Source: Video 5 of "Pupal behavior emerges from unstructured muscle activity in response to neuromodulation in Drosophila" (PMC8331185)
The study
The authors image calcium in the body-wall muscles of intact Drosophila melanogaster pupae, inside a puparium made transparent, to describe the pupal ecdysis behaviour muscle by muscle and test how neuromodulatory neurons affect it.

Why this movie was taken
It is a reference set of examples of the movements the authors name, seen from the lateral side. The animal carries hlk-LexA driving GCaMP6s in muscles (hlk>GCaMP6s, no neuronal manipulation); white signal is GCaMP6s fluorescence, brighter when muscle calcium rises. Widefield epifluorescence stereomicroscope, one side of the animal, 2 frames per s, normally background-subtracted and contrast-enhanced. Single panel; clips appear to follow one another, with printed labels giving phase (e.g. P3) and movement name (e.g. PostSwing). Playback is 10 fps, except the posterior contraction at 5 fps. The printed clock is in seconds and probably restarts with each clip (unsure). The white outline is not explained, and the text does not say which end is anterior. Scale bar 250 µm.

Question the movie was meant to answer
Which muscles or body regions show calcium activity during each labelled movement, and how does that activity change over time?

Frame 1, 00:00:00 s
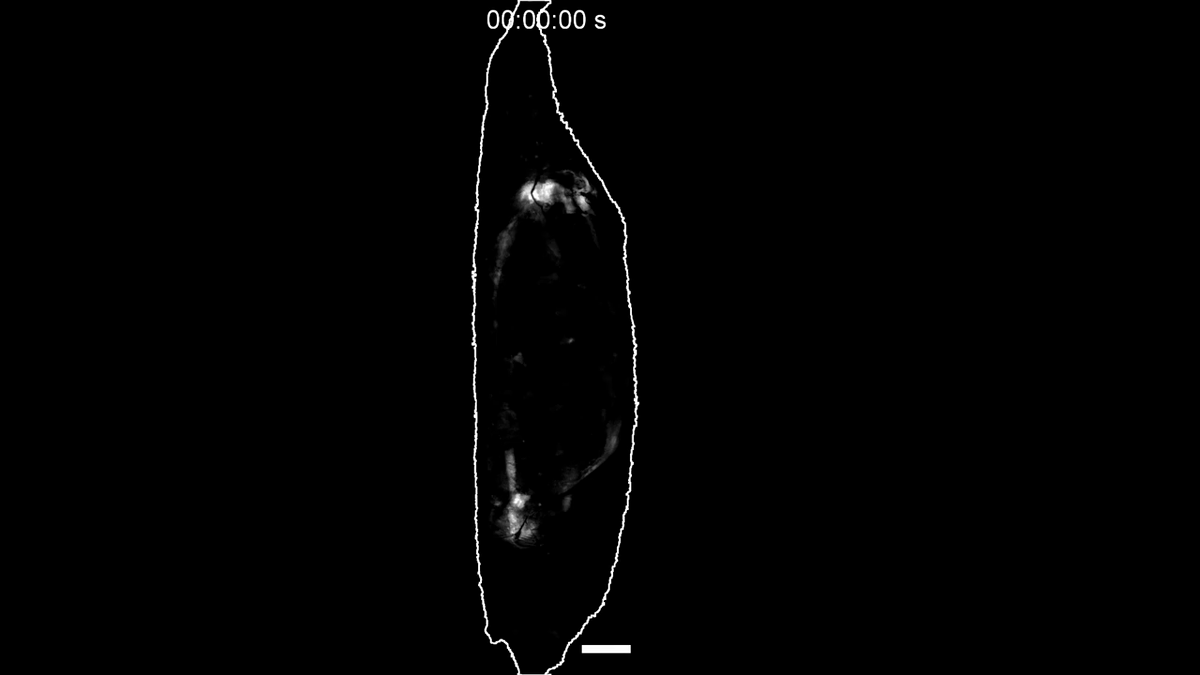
The system is a fly pupa inside its puparium, where segmentally repeated larval body-wall muscles still power movement while the adult is being built. Motor neurons excite these muscles, calcium enters the cytoplasm and the fibres shorten. GCaMP6s in the muscles brightens with that calcium, so it reports which muscles are being driven, though its slow decay outlasts each excitation. From other work, ecdysis-triggering hormone acts on peptidergic neurons, including those releasing CCAP and bursicon, to organise this activity into a sequence of behavioural phases that repositions the body, sheds the old cuticle and everts the head and appendages. Here the circuit is unmanipulated, so the clips should show the normal recruitment pattern behind each named movement.

At this moment the animal shows no body-wide contraction. Most of the mid-body musculature is dark, so its calcium is low, while compact regions near both ends are bright. Dimmer elongated bands, probably individual muscles or small groups, run along one flank, and a curved band follows the opposite flank near one end. One frame cannot separate active contraction from persistently high baseline signal or bunched tissue. No phase label is shown yet, and I cannot say which end is the head.

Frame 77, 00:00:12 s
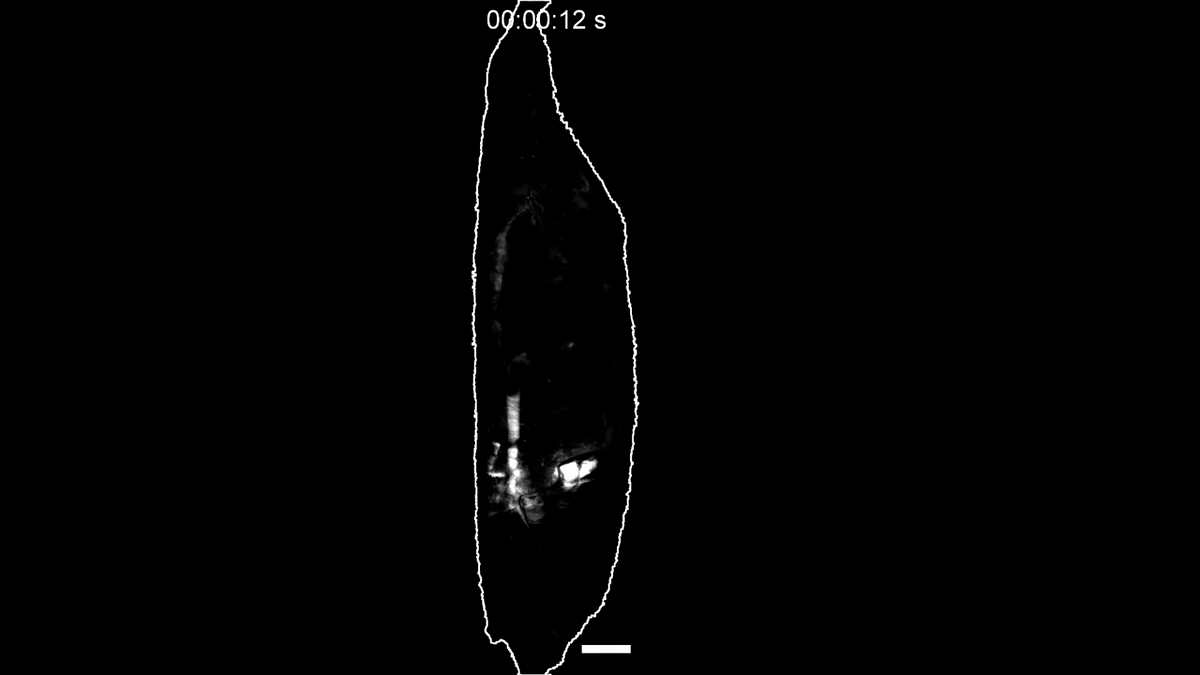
The pupa is performing the movement labelled P1 Lift, in which neural drive is concentrated in muscles near one end of the body. The compact group near the opposite end fades by about 4 s, so that signal was mostly a decaying calcium transient, not fixed baseline. Meanwhile a muscle group beside the curved band becomes intensely bright between 2 and 4 s and stays active as it bunches into adjoining blocks.

On the other flank, shorter oblique or transverse muscles brighten from about 3 s. By 8 s the next longitudinal muscle toward mid-body is recruited. It brightens further and shortens by roughly a quarter by 12 s, as expected if calcium is driving contraction. The end of the body is drawn about 100 µm toward mid-body, so these muscles probably pull together to raise and retract it. In other work, the lift opens an air pocket at the posterior end of the puparium (PMC5720592), which would make this end posterior.

The sustained signal suggests maintained motor drive, though slow GCaMP decay and tissue bunching may add to it. The dimming curved band could be losing calcium or being displaced.

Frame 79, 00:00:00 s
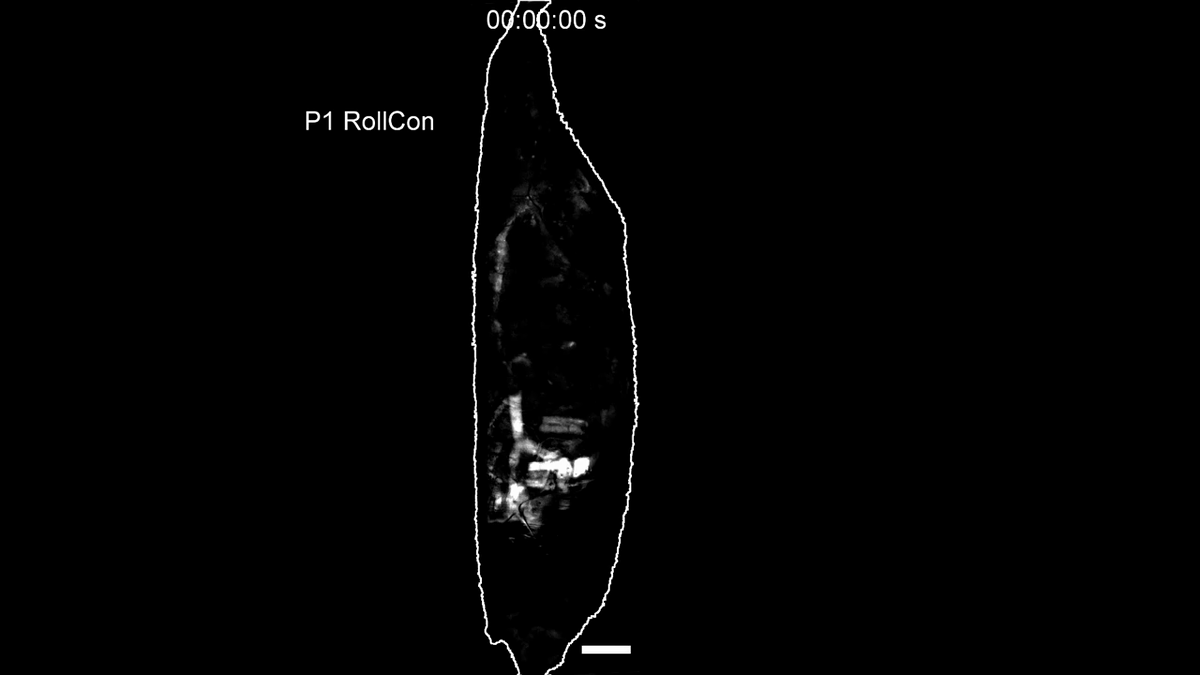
The clock has restarted and the label now reads P1 RollCon, presumably a rolling contraction. This is a new clip, so the differences from the last frame compare two movements and do not show one turning into the other over a known time.

Muscle drive still lies in the same end region as during Lift, and the longitudinal muscle on one flank and the bunched group on the other remain bright. What is new is activity in the side wall between them. Fibres crossing the long axis form an intensely bright band, an oblique muscle joins this band to the longitudinal one, and a dimmer pair of parallel fibres lies further toward mid-body. From their orientation, these crossing fibres are probably lateral transverse muscles, which would narrow the body wall around its circumference.

The dimmer pair could be starting to be recruited, as in a wave moving toward mid-body, or could be decaying after earlier activity. One frame cannot tell which. Lift-like longitudinal tone may persist beneath the rolling movement.

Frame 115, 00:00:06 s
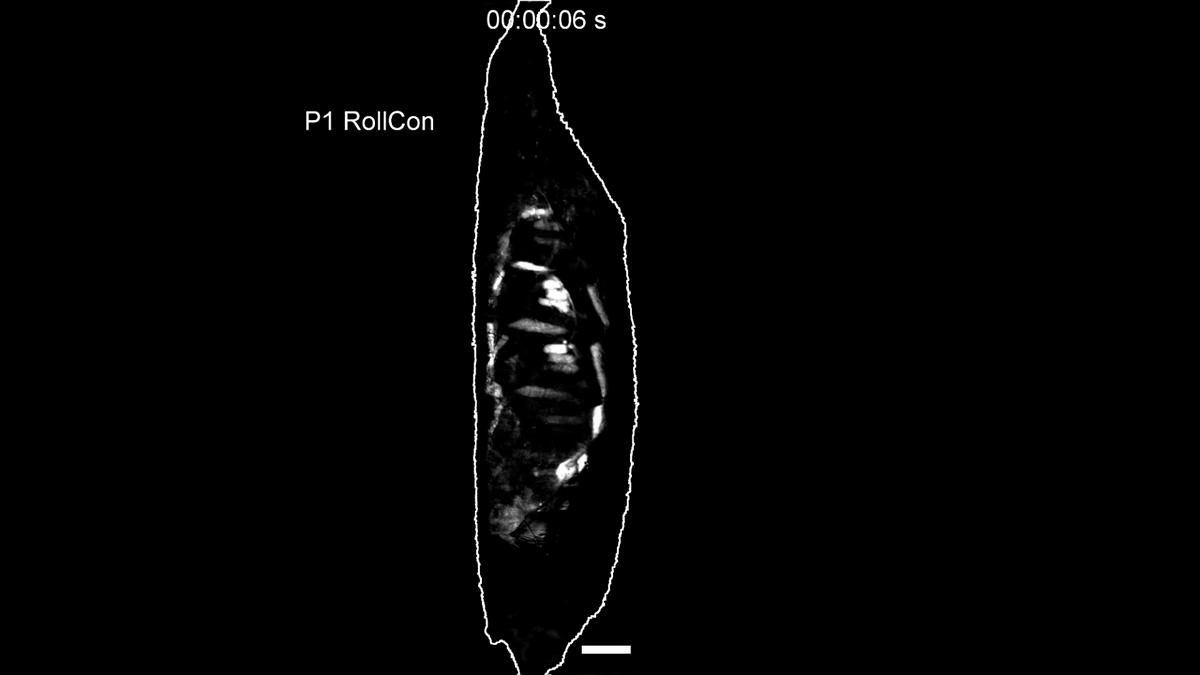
The pupa is sending a wave of muscle contraction from the end active at the start toward the other. The dim transverse pair noted at 0 s was being recruited: it brightens and shortens to about half its length by 3 to 4 s. Successive segments' transverse groups switch on near 1, 3 and 6 s, and spindle-shaped muscles between them follow the same progression. Behind the front, the first pair dims and lengthens again by 6 s, so contraction is passing along rather than spreading and holding.

The Lift longitudinal muscle fades by about 3 s, so its tone does not persist beneath the roll. Longitudinal muscles on the opposite flank then activate in the same direction, roughly 2 to 4 s behind transverse muscles at the same level, though some could be turning into view. Motor circuits in neighbouring segments probably fire with a delay, narrowing each segment before shortening that flank. In larval crawling, by contrast, longitudinal muscles generally lead.

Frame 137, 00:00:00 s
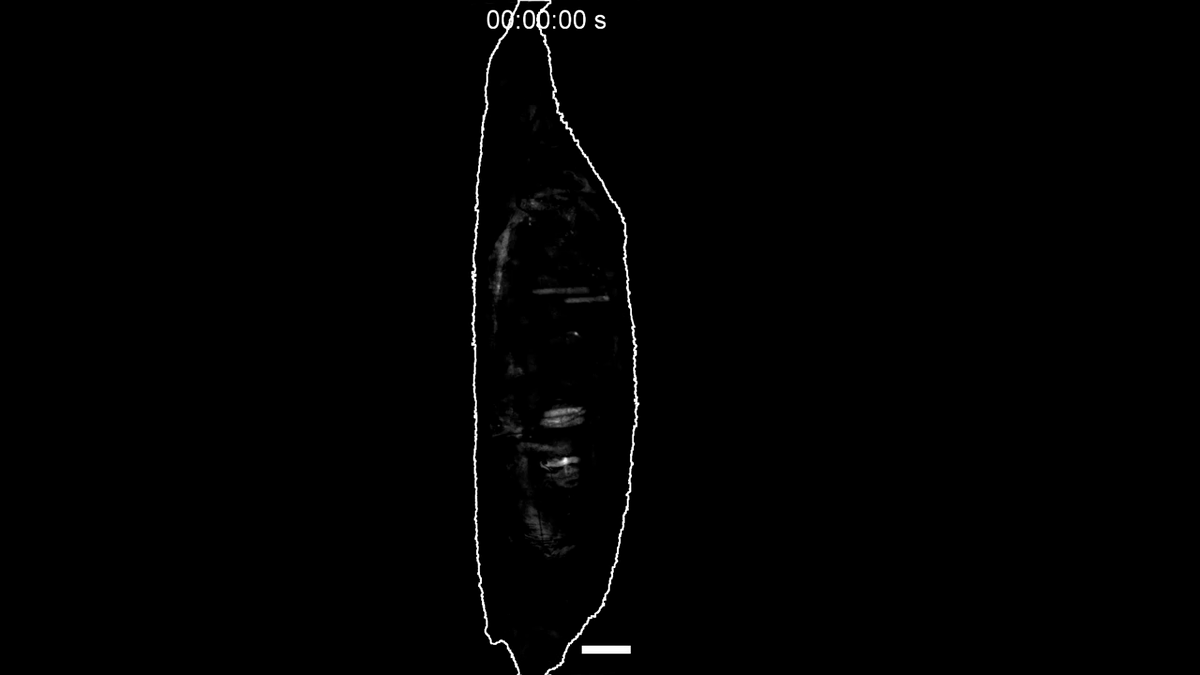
The rolling wave runs on to the far end of the body while the muscles behind it relax. Between 6 and 9 s the transverse muscles near the starting end go dark first and the mid-body groups dim next, as the group nearest the far end brightens. The flank longitudinals strengthen by about 7 s, strongest at mid-body, then begin to fade, and the bunched block at the starting end stretches into a thin strip. This supports the earlier lag of longitudinal behind transverse muscles and suggests that each segment's motor drive is brief.

From about 7 s, a longitudinal muscle at the starting end brightens on the opposite flank. It may be the Lift muscle re-entering activity, perhaps the start of another cycle.

The clock then restarts in an unlabelled new clip. Calcium is low in most muscles, with only weak signal in scattered transverse groups. The mid-body pair is thin and long, so probably little contracted. The drop in activity is a change of clip, not the end of this wave.

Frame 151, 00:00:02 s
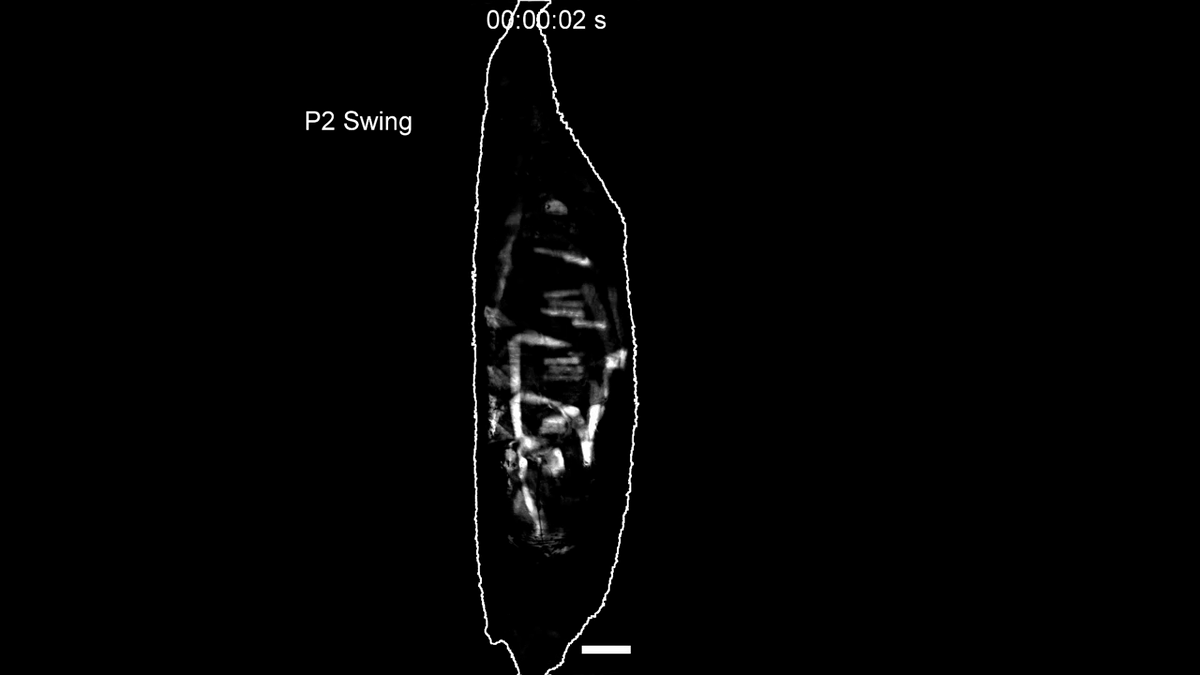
The pupa begins the movement labelled P2 Swing by driving transverse, oblique and longitudinal muscles together, starting at one end. Near 0 s the terminal fibres brighten first. By 1 s longitudinal muscles on both flanks of the next segment are intensely bright, and by 2 s the longitudinal muscle one segment further has joined. In each of these segments the oblique muscle lights slightly before the longitudinal one, and segments already recruited stay bright.

Mid-body transverse fibres, and obliques nearer the far end, brighten from about 1 s, ahead of the longitudinal front. The mid-body pair shortens by about a quarter and is pulled roughly 100 µm toward the active end, so longitudinal shortening is moving tissue.

Compared with RollCon, drive spreads faster and overlaps more, probably through a stronger, tightly coupled motor wave. In other work, swings are anteriorly directed waves alternating left and right. That would make the starting end posterior, but this view cannot show the alternation.

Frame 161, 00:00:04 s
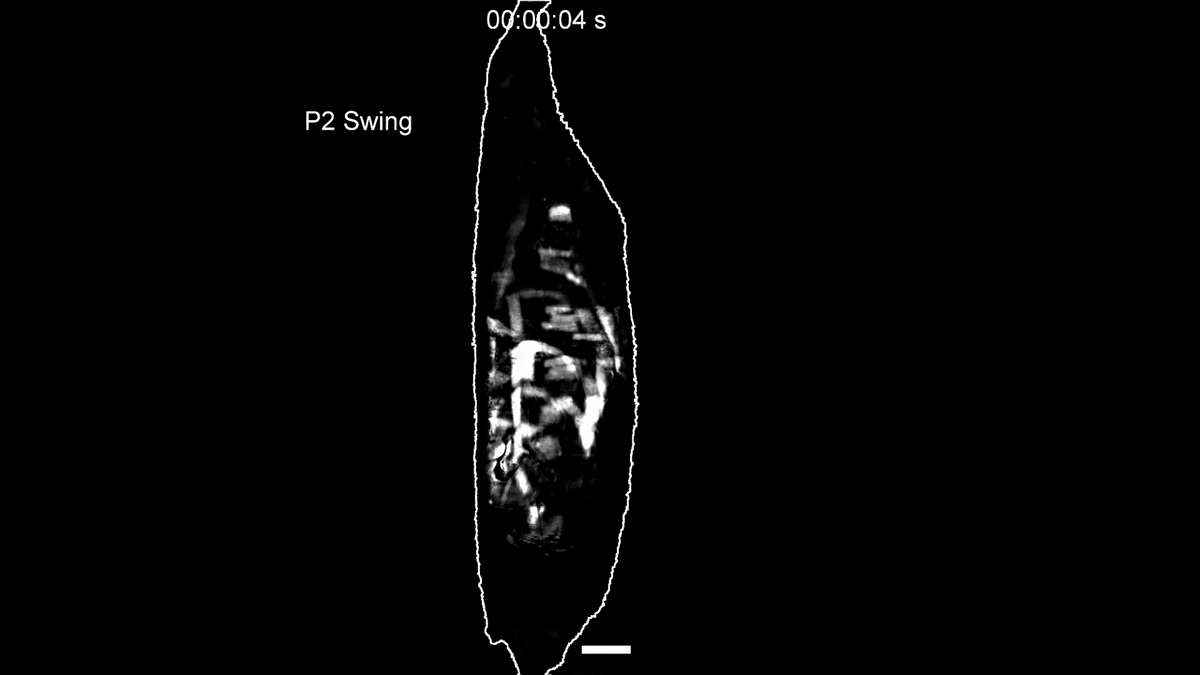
The Swing wave moves another segment toward the far end, while motor drive behind it is held in the longitudinal muscles but falls in the transverse ones. In the segment that led at 2 s, a second longitudinal fibre lights beside the first by 3 s. By 4 s the two form one intensely bright block, shortened by roughly a fifth, so force is probably built by adding parallel fibres as well as driving each harder.

The next segment's longitudinal muscle appears faintly at 3 s, with its oblique visible only by 4 s, so the oblique-first order I described does not hold here. Longitudinals on the opposite flank also advance. Transverse muscles and a compact group near the far end brighten ahead of this front, again suggesting early transverse drive.

Near the starting end, the transverse block dims from 2 to 4 s. Muscles emerging along one edge could be newly active or turned into view by the swing.

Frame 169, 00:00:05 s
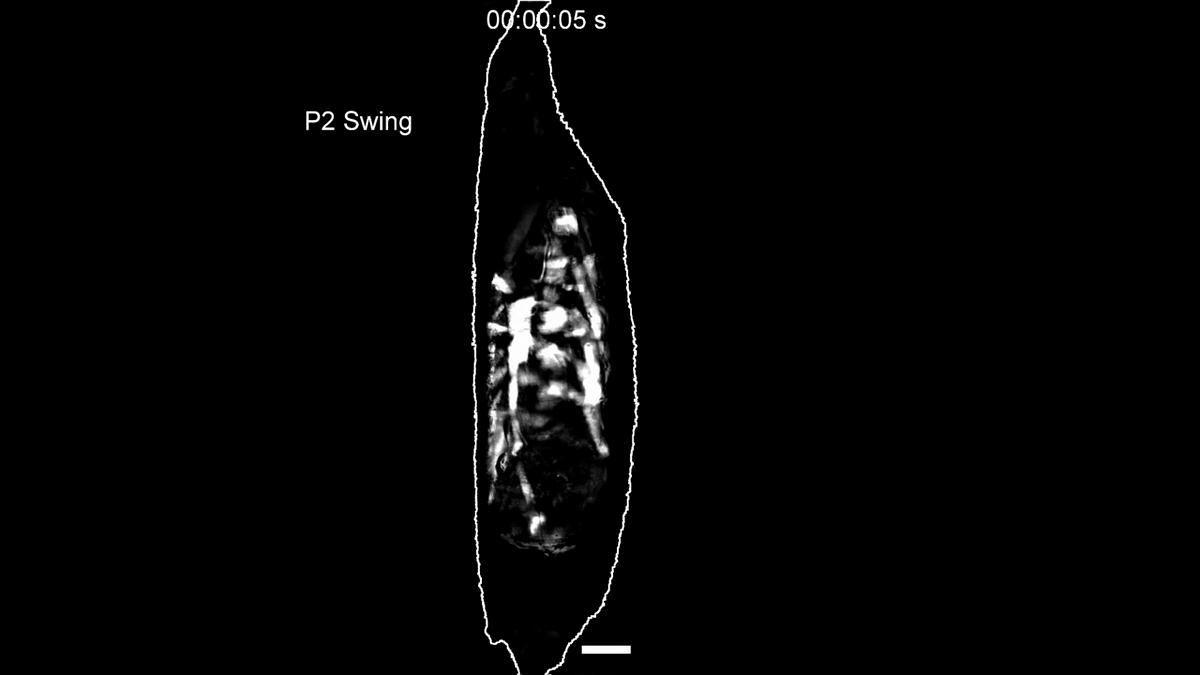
The Swing wave recruits the next segment at full strength while segments behind it release. The longitudinal muscle that was faint at 4 s becomes an intensely bright double block, shortened by about a fifth. Its oblique brightens first where the two meet, so a slight oblique lead returns here. The transverse fibres at this level, separate strips a moment ago, brighten and bunch into a compact mass, so both sets are now driven together.

Behind the front, the segments nearest the starting end lose transverse signal, and their longitudinals on both flanks become thin and elongated. The longitudinal drive I called held therefore lasts only about two segments. Ahead, the far-end compact group is pulled roughly 50 µm toward the front. Tissue thus converges on the active segments, whose contraction probably stretches the relaxing muscles behind.

Longitudinals on the opposite flank advance too and move inward, which could reflect narrowing of the body or some turning during the swing.

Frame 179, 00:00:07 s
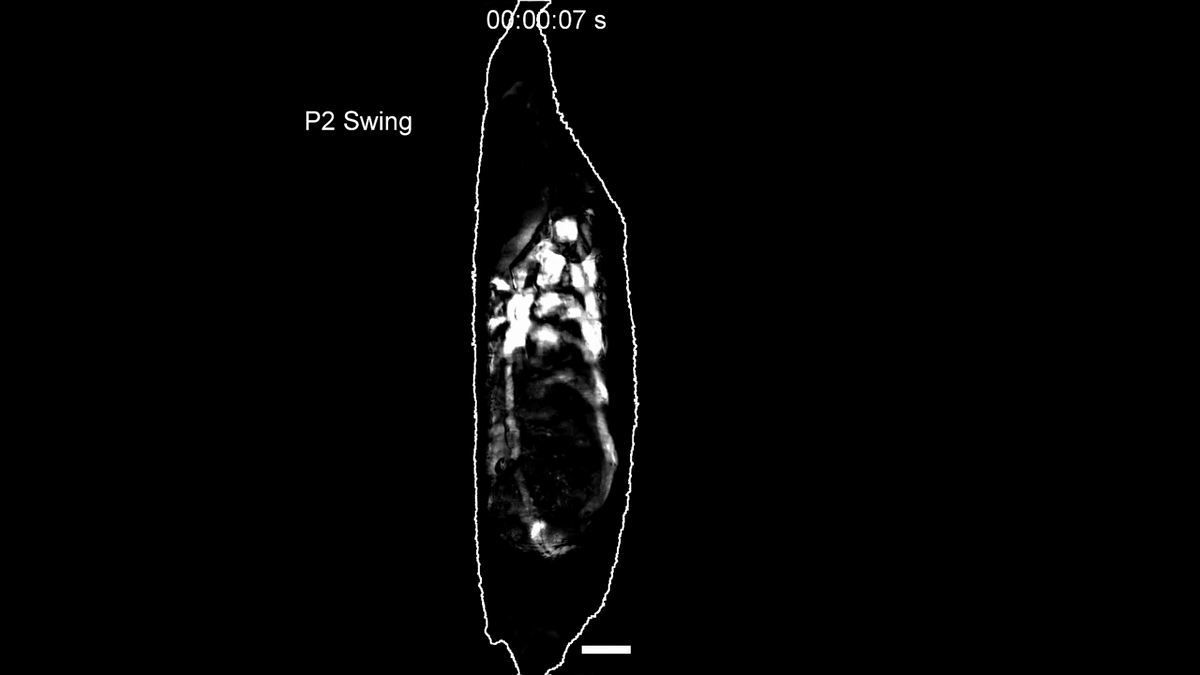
The Swing wave reaches the far end of the musculature as the segments behind it relax. Between 5 and 7 s the transverse fibres there brighten and merge into an intense compact mass, while those at mid-body fade to dim arcs. The compact group at the far end is drawn another 40 µm or so toward mid-body.

The two leading longitudinal blocks stay strongly active, while the muscle behind them dims and thins by 7 s, which supports the two-segment span of longitudinal drive. Only a weak fibre beyond the blocks lights from about 6 s, after its neighbouring transverse group, so transverse muscles lead again. On the opposite flank, longitudinals brighten and thicken near the far end and fade behind.

The relaxed region near the starting end bulges on that opposite flank, where a faint curved band appears, either newly active or turned into view. Contraction ahead probably displaces haemolymph into these slack segments, though body turning could contribute.

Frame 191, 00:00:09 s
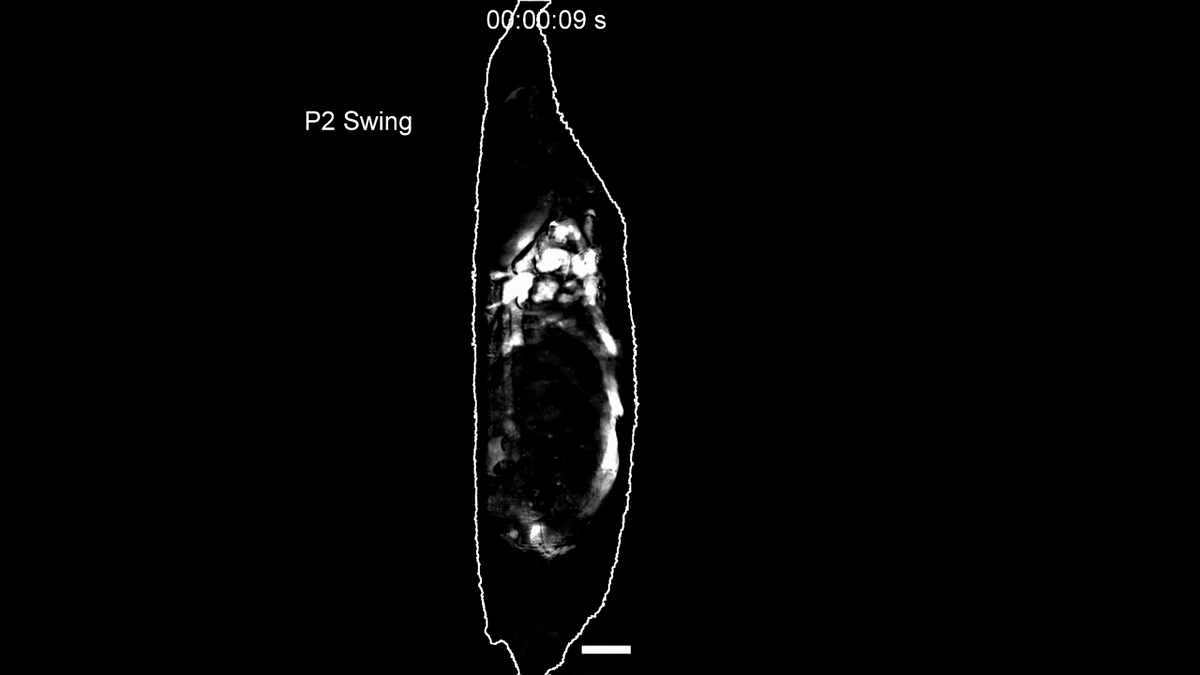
The Swing wave is ending in the far segments, while longitudinal drive rises again near the starting end on the opposite flank only. Of the two strong longitudinal blocks, the trailing one fades from about 8 s and lengthens by about half by 9 s, as its transverse group also dims. The leading block stays bright and moves roughly 80 to 100 µm toward the far end. Its trailing partner is probably releasing and being stretched, so drive narrows to about one segment as the wave runs out. The weak fibre beyond it strengthens, the last step of that front.

On the opposite flank, signal in the longitudinals nearest the starting end more than doubles between 7 and 8.3 s, but the transverse fibres beside them stay dark. The Swing began with these transverse groups, so this looks like a late drive confined to one flank rather than another full wave. It could be muscles of the other body side reaching the visible edge as the abdomen bends, and turning could add to the brightness. I earlier attributed this flank's bulge to displaced haemolymph; renewed muscle activity or turning may also contribute.

